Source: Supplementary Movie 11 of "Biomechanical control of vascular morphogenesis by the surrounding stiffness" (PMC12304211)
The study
The authors grow human umbilical vein endothelial cells (ECs) in a microfluidic device, where they sprout into a fibrin-collagen gel and form branches with a lumen. They film how tip ECs move and how the nearby lumen changes, and test how pericytes and the stiffness of the gel affect these.

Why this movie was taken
It is the example of an EC branch grown together with human placental pericytes, to be compared with branches of ECs alone. It is a single panel of transmitted light (differential interference contrast, DIC) with no fluorescent marker, so ECs and pericytes are not told apart by colour. The red line is a drawn overlay: the trajectory of one tracked tip EC, followed by hand using the centre of its nucleus. The clock at upper left is hours:minutes and runs from 00:00 to 03:10; frames appear to be 5 min apart. No scale bar is visible in the first and last frames.

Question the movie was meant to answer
With pericytes present, how does the tracked tip EC move over time, and does the size of the lumen near it change or not?

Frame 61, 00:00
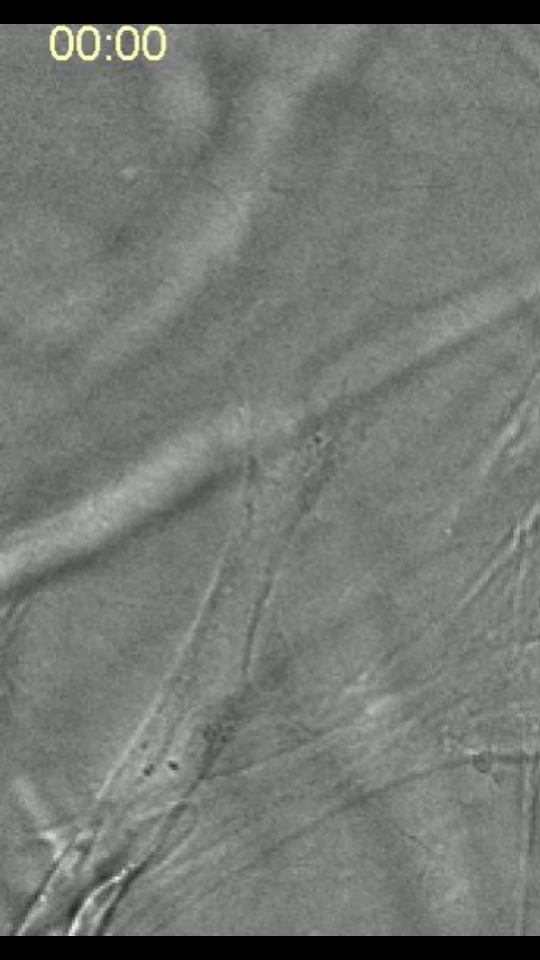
An endothelial sprout is invading a fibrin-collagen gel. In such sprouts, the tip EC pulls on the matrix through actin-rich protrusions and integrin adhesions and clears a path with membrane-bound proteases. The ECs behind it keep their junctions and hold open a lumen, which fluid pressure from the parent channel can help inflate. Tip and lumen are mechanically linked: an advancing tip makes room for the lumen to extend, but loading pressure into the lumen of such on-chip branches expands them, stretches the ECs and inhibits directed migration and elongation [PMC9098626]. Pericytes lay down basement membrane with the ECs and keep tubes long and narrow, whereas tubes of ECs alone widen and shorten over days [PMC9441561], so the experiment asks whether, with them present, the tip still moves and the nearby lumen still changes calibre.

At the start, the branch is already long and slender. Two roughly parallel edges, seen by refraction, probably mark its walls, with a smooth space between them that is likely lumen, although DIC alone cannot prove it is open to the end. Granules cluster at the far end and along one wall, probably organelles packed around nuclei, so the far cluster may belong to the tip EC. Thin processes fanning from the branch base could be pericytes or other ECs; without a marker I cannot assign them. The blurred tubes are probably neighbouring branches at other depths. No trajectory is drawn yet, so the tip's motion is still unknown.

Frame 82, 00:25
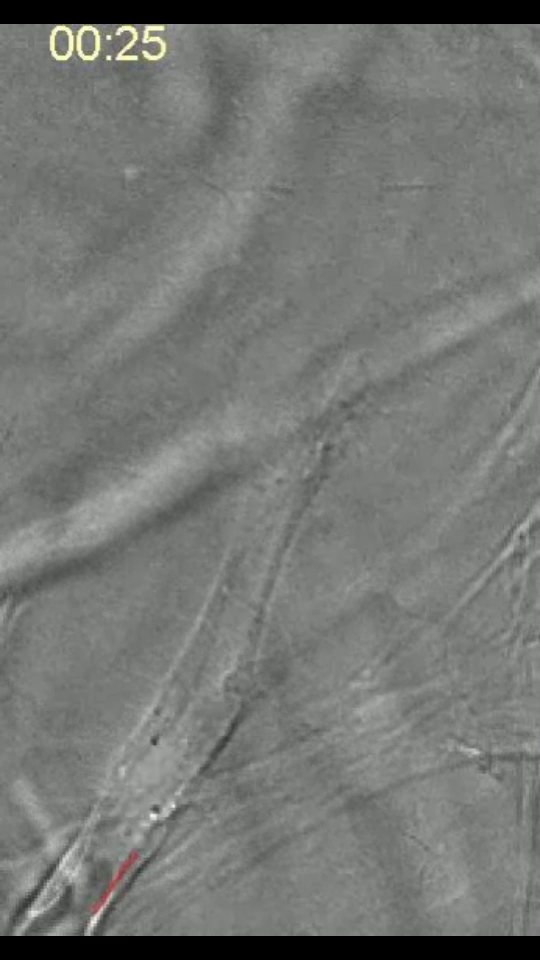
The tracked EC is moving forward along the branch, and the branch front is advancing too. The trajectory begins near the base and lengthens steadily toward the far end from 00:05, reaching about one branch width by 00:25. I had suggested that the tip EC was in the far granule cluster; the track instead places its nucleus near the base, well behind the front. A refractile edge travels up the same wall just ahead of the track, probably the cell's leading part, so this EC seems to be crawling along the tube, perhaps to overtake others. Such reshuffling of ECs is known from other sprouts.

At the front, two short processes become one: the side process fades as the other extends. The sprout may be choosing a direction by stabilising one protrusion, although a focus shift could hide the other.

Between the walls, the presumed lumen keeps roughly the same calibre, so the tracked cell's movement is not yet accompanied by clear dilation or collapse. Whether pericytes are responsible cannot be judged here.

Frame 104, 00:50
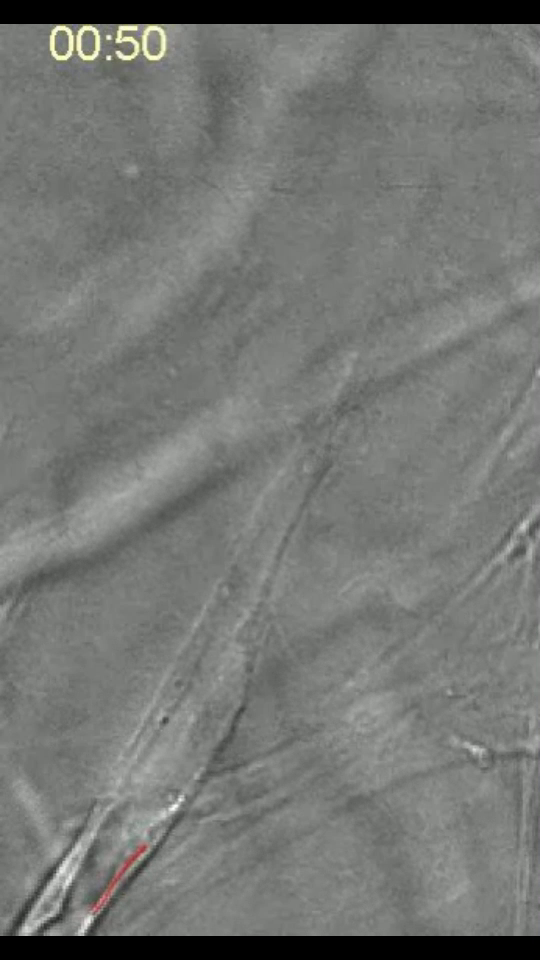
The tracked EC has nearly stopped: its nucleus gains only a small step, mostly by 00:30, then hardly moves, after travelling several times farther in the previous 25 min. The branch's foremost process also stays about where it was. This weakens my idea that the cell is steadily crawling past its neighbours; its migration looks intermittent. Such pauses can reflect adhesions that hold without releasing, opposing pull from junctions with neighbours, or a brace from pericytes or matrix, but the movie cannot separate these.

The branch is not idle. Refractile granules just ahead of the nucleus shift slightly forward. By the opposite wall, one dark granule jumps frontward by 00:30 and then holds while the nucleus holds, whereas another creeps on. Farther along the tracked cell's wall, a ruffled edge keeps moving frontward through the nucleus's pause and smooths into a rounded lobe by 00:45, less sharply outlined at 00:50. The smooth space continues into it, so it could be the front of a widening lumen bulging the wall, or a cell's leading lobe.

Around the nucleus, the presumed lumen shows no clear sustained dilation or collapse; any widening is farther forward, where the lobe has arrived.

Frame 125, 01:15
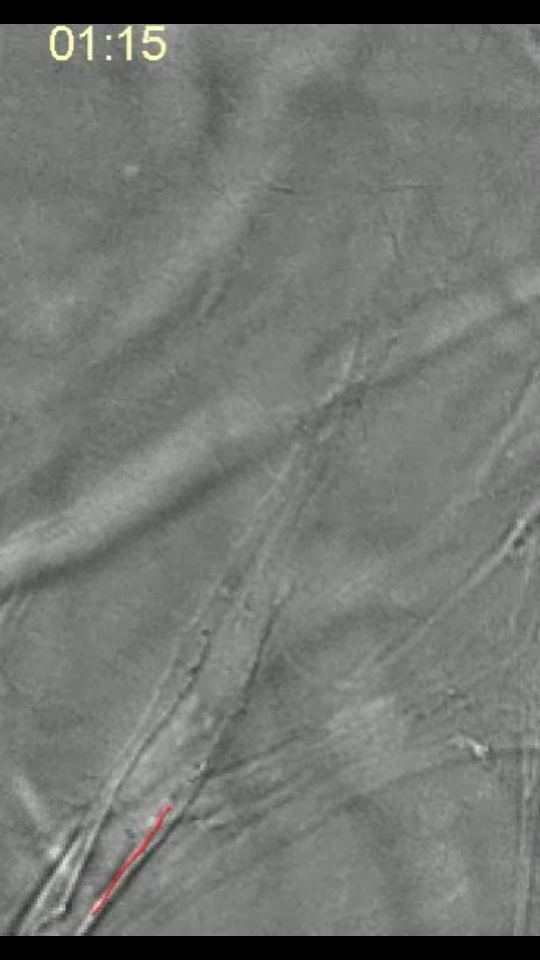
The tracked EC has started moving again, so the earlier stall was a pause rather than an arrest. Its nucleus advances in fairly even steps until about 01:05, then slows, covering less ground than in the first run. This fits a cycle in which the cell grips ahead, pulls its nucleus forward, then waits for new adhesions or for rear junctions to yield, though the movie shows no adhesions or forces. The refractile granules ahead of the nucleus advance with it, suggesting that they belong to the same cell.

The lobe farther along this wall travels on toward the branch front, and the wall stays bulged out behind it: where it has passed, the branch becomes roughly a quarter to a third wider between its outer walls. The smooth, wide space extends frontward with it, so the lumen is probably widening well ahead of the nucleus, although a thick cell sliding along the wall could look similar. Granules along the opposite wall also move frontward, so several cells may be migrating together. The foremost process gains little, but fine filaments become visible in the gel beyond it by 01:10, probably probing.

The inner edge of the opposite wall sharpens by 01:15, with little change in calibre beside the nucleus itself.

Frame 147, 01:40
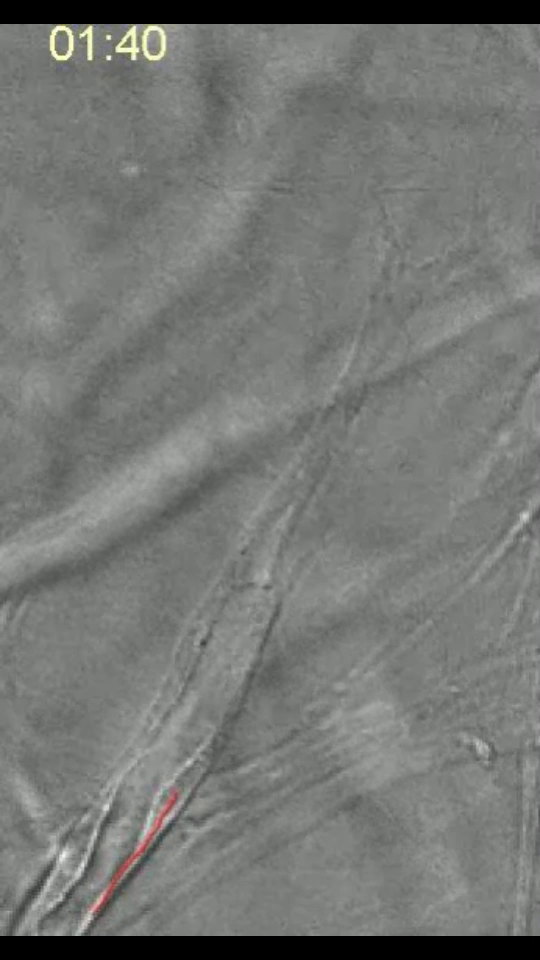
The tracked EC has nearly stalled again: its nucleus gains a small step by 01:20, holds until 01:35, then edges forward at 01:40. This second pause supports intermittent migration. A sharp inner border now emerges beside the nucleus and runs to the granules ahead, outlining what is probably a spindle-shaped cell lying flat along the wall, its body facing the lumen.

Other cells keep moving. Granules by the opposite wall travel frontward farther than the tracked nucleus, so one EC's pause does not stop its neighbours. At the front, a long process with fine branches shows clearly beyond the former end, probably probing the gel. Some of these filaments were faintly visible at 01:15, so better focus explains part of the apparent extension.

The widened space farther along has stopped extending: its front barely moves after about 01:20, and a cross-border now caps it where it meets the narrow front, perhaps the blind end of the wide lumen or a cell edge. The space beside the nucleus looks slightly narrower as the tracked cell's inner border stands out from the wall, while the swollen stretch farther forward keeps its new width.

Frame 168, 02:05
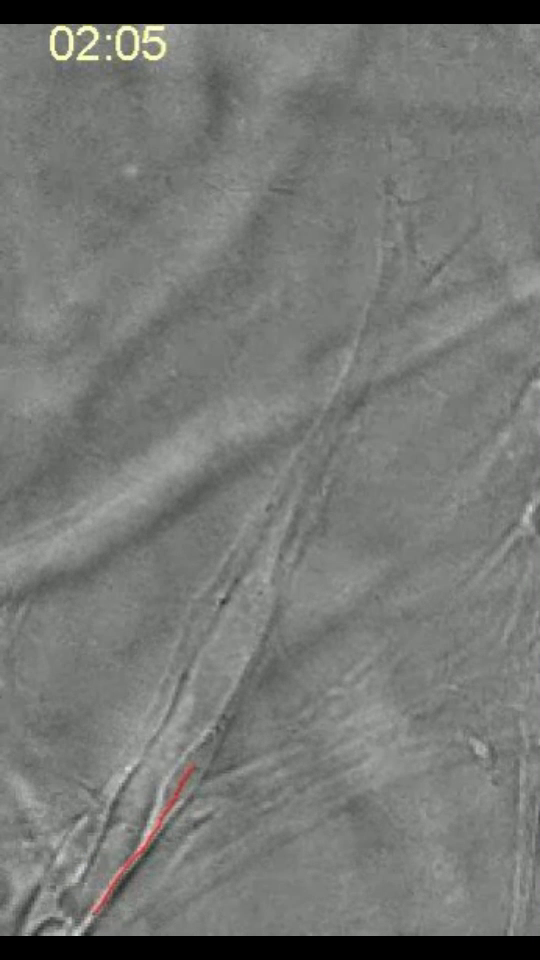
The tracked EC has begun its third forward run: its nucleus holds still until 01:45, then moves in small, fairly even steps from 01:50 to 02:05. Pauses therefore recur without ending migration, consistent with repeated cycles of anchoring and release, though no adhesions are visible. The granules ahead also end up farther forward, and the inner border from nucleus to granules becomes more continuous, supporting the idea of one elongated cell along the wall.

On the opposite wall, a dark granule travels frontward farther than the nucleus, so cells on both sides are probably advancing at their own pace. At the front, the sprout consolidates: one edge of the foremost process becomes continuous about a branch width farther along the path the fine filaments had marked, probably as cytoplasm fills it, though focus may help. The prongs beyond still come and go, and a long side filament is lost after 01:55, leaving a shorter one.

The presumed lumen persists but narrows beside and just ahead of the nucleus, because the tracked cell's own inner border moves inward as its body advances; the opposite inner border stays about where it was. The cross-border fades into a taper at nearly the same place, so the wide space still ends there.

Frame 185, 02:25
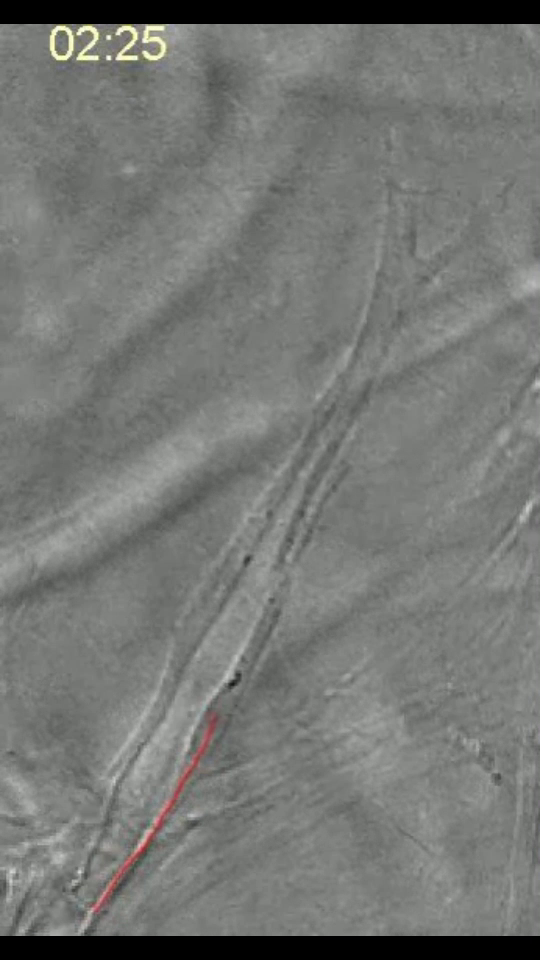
The tracked EC's third run continues and speeds up: its nucleus moves forward at every step from 02:10, with the larger steps after 02:15, covering far more ground than in either pause. The granules ahead gather into a compact dark cluster and advance with the nucleus at a nearly constant distance, as expected if both belong to one cell moving without much stretching. Behind the nucleus, the inner border flattens and retreats from the lumen, so the thick cell body is probably leaving the base.

On the opposite wall, the dark granule moves frontward about as far as the nucleus, so the cells now advance at similar speed, while the foremost process gains nothing lasting.

The presumed lumen looks wider where the body has left and slimmer ahead of the granules, where the earlier swelling has smoothed out. This suggests that passing cell bodies reshape it locally rather than dilating it overall, although a focus change could contribute.

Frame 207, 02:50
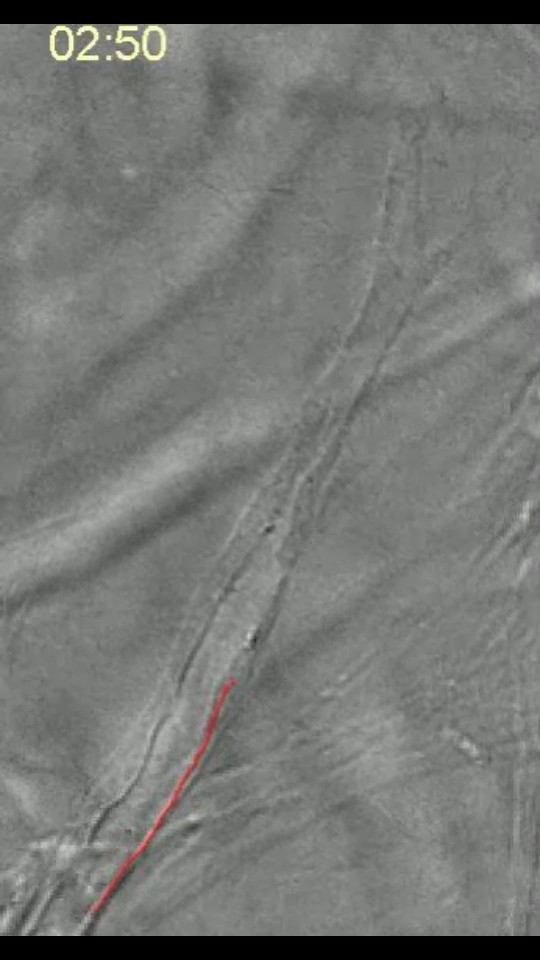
The tracked EC finishes its third run and pauses again: its nucleus advances until 02:35, holds until 02:45, then makes only a small step by 02:50. The granules ahead follow nearly the same timing, moving mostly before 02:35 and then creeping, so nucleus and forward cytoplasm slow together. The dark granule on the opposite wall covers a similar distance overall and also holds from 02:40 to 02:45.

The branch front continues to fill in. Its second edge becomes continuous up to the fork, so a broader, two-edged process now occupies the path that thin filaments had marked, while the fork itself shifts forward only a little. Probably cytoplasm is filling a stabilised protrusion, which need not contain lumen.

Behind the nucleus, a sinuous inner border emerges on the opposite wall and cuts across formerly smooth space, so the widening I noted at 02:25 did not last. Another cell entering or thickening there could narrow the lumen locally, although the outer edge blurs, suggesting some focus change. Ahead of the nucleus, calibre stays about the same.

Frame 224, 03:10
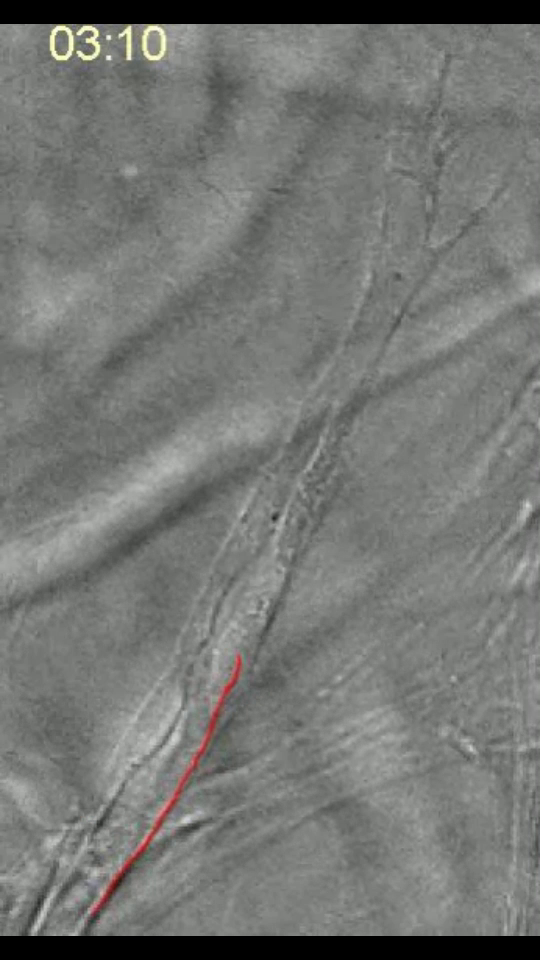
The tracked EC ends its pause and starts a fourth, slower run: its nucleus barely moves by 02:55, then gains small, steady steps to 03:10. The compact granules ahead spread apart while shifting frontward, so the cell is probably rearranging its forward cytoplasm as it restarts. The dark granule on the opposite wall moves less than the nucleus.

The branch front extends more clearly now. One prong grows steadily along the side path and another pushes ahead with fine branches, as if two protrusions were being stabilised, without showing that lumen follows.

Behind the nucleus, the opposite inner border becomes continuous and bows inward, probably as a spindle-shaped cell moves in. This supports local narrowing there, although focus changes too.

Over the whole movie, the tracked EC goes forward without a clear reversal, in runs and pauses. The stretch ahead of its start became wider between its outer walls as a swelling passed, and has stayed wider, but thickening cells on both sides took back much of that room, so I see no clear lasting gain in the presumed lumen itself. Whether pericytes cause this requires the EC-only branches.

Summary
An endothelial sprout invades gel by extending protrusions at its front, while the ECs behind crawl along the tube and keep its walls around a lumen. Here the branch advanced and its cells moved at different paces. The tracked EC ran forward until 00:25, nearly stalled to 00:50, ran again until about 01:05, slowed, and held from 01:20 to 01:35. Its third run, from 01:50 to 02:35, was fastest after 02:15; it then paused until about 02:55 and crept forward to 03:10. It never clearly reversed, and granules ahead of the nucleus mostly moved with it, probably within one elongated cell. Well ahead of it, a swelling moved frontward along the same wall until about 01:20 and left the branch wider; bodies of the tracked cell and of cells on the opposite wall then took up part of that room. At the front, fine filaments were visible by 01:10, a broader process followed their path from about 02:05, and two prongs extended by 03:10. Pericytes could brace the tube or limit these changes, but no pericyte was identifiable.

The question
The tracked EC moves persistently forward in runs and pauses, without clear reversal; the track at 00:50, 01:40, 02:25 and 03:10 shows this clearly. The presumed lumen near the nucleus shows no sustained dilation. Farther ahead, it widened for a time: between about 00:40 and 01:20 the branch grew roughly a quarter to a third wider between its outer walls as the swelling passed. That outer width persisted, but by 02:25 the space between the inner borders had slimmed to about its earlier calibre. Behind the nucleus, space opened at 02:25 and the opposite border bowed inward by 03:10, probably narrowing it. Roughly constant calibre is therefore a fair overall reading, with one transient expansion and local narrowing. The movie answers the motion part clearly and the lumen part only partly, because DIC has no lumen marker and focus shifts. It cannot show that pericytes cause either behaviour. In two other movies of the study (4 and 5), which I take to be ECs alone, the tracked tip stalls or turns back late on, unlike here, but single examples cannot settle it.

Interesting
First, the tracked nucleus stays well behind the foremost processes throughout, and the front gains at least as much ground. Tracked tips in the study's Movies 6 and 7 also trail their branch front, inside a spindle-shaped body on the wall, so a long forward extension may be usual for these tip ECs; other cells could still lead. I am confident of the separation, but unsure of the cause. Mosaic membrane and nuclear labels would tell.

Second, the swelling kept moving frontward while the tracked nucleus was paused from 00:30 to 00:50, and had almost stopped by 01:20, before the fastest run. Lumen extension and nuclear movement may thus be uncoupled for tens of minutes, or the nucleus may advance best when the lumen ahead is not expanding. I am confident of the timing, less sure that the swelling is lumen rather than a cell body. A perfused dye with a membrane label would tell.

Third, ECs on opposite walls move forward out of step: near 01:40 opposite-wall granules outpace the paused nucleus, whereas by 03:10 they lag. This could mean that junctions let neighbours slide past one another. I am moderately sure, since granules are imperfect markers of cells. Nuclear and VE-cadherin imaging, with junction perturbation, would test it.

Fourth, fine filaments precede a broader process, and two prongs persist at 03:10. The sprout may be scouting a path before committing cytoplasm, and perhaps starting to bifurcate. The sequence is fairly clear, but branching is a guess. Actin and lumen labels, longer filming and filopodial inhibition would test it.

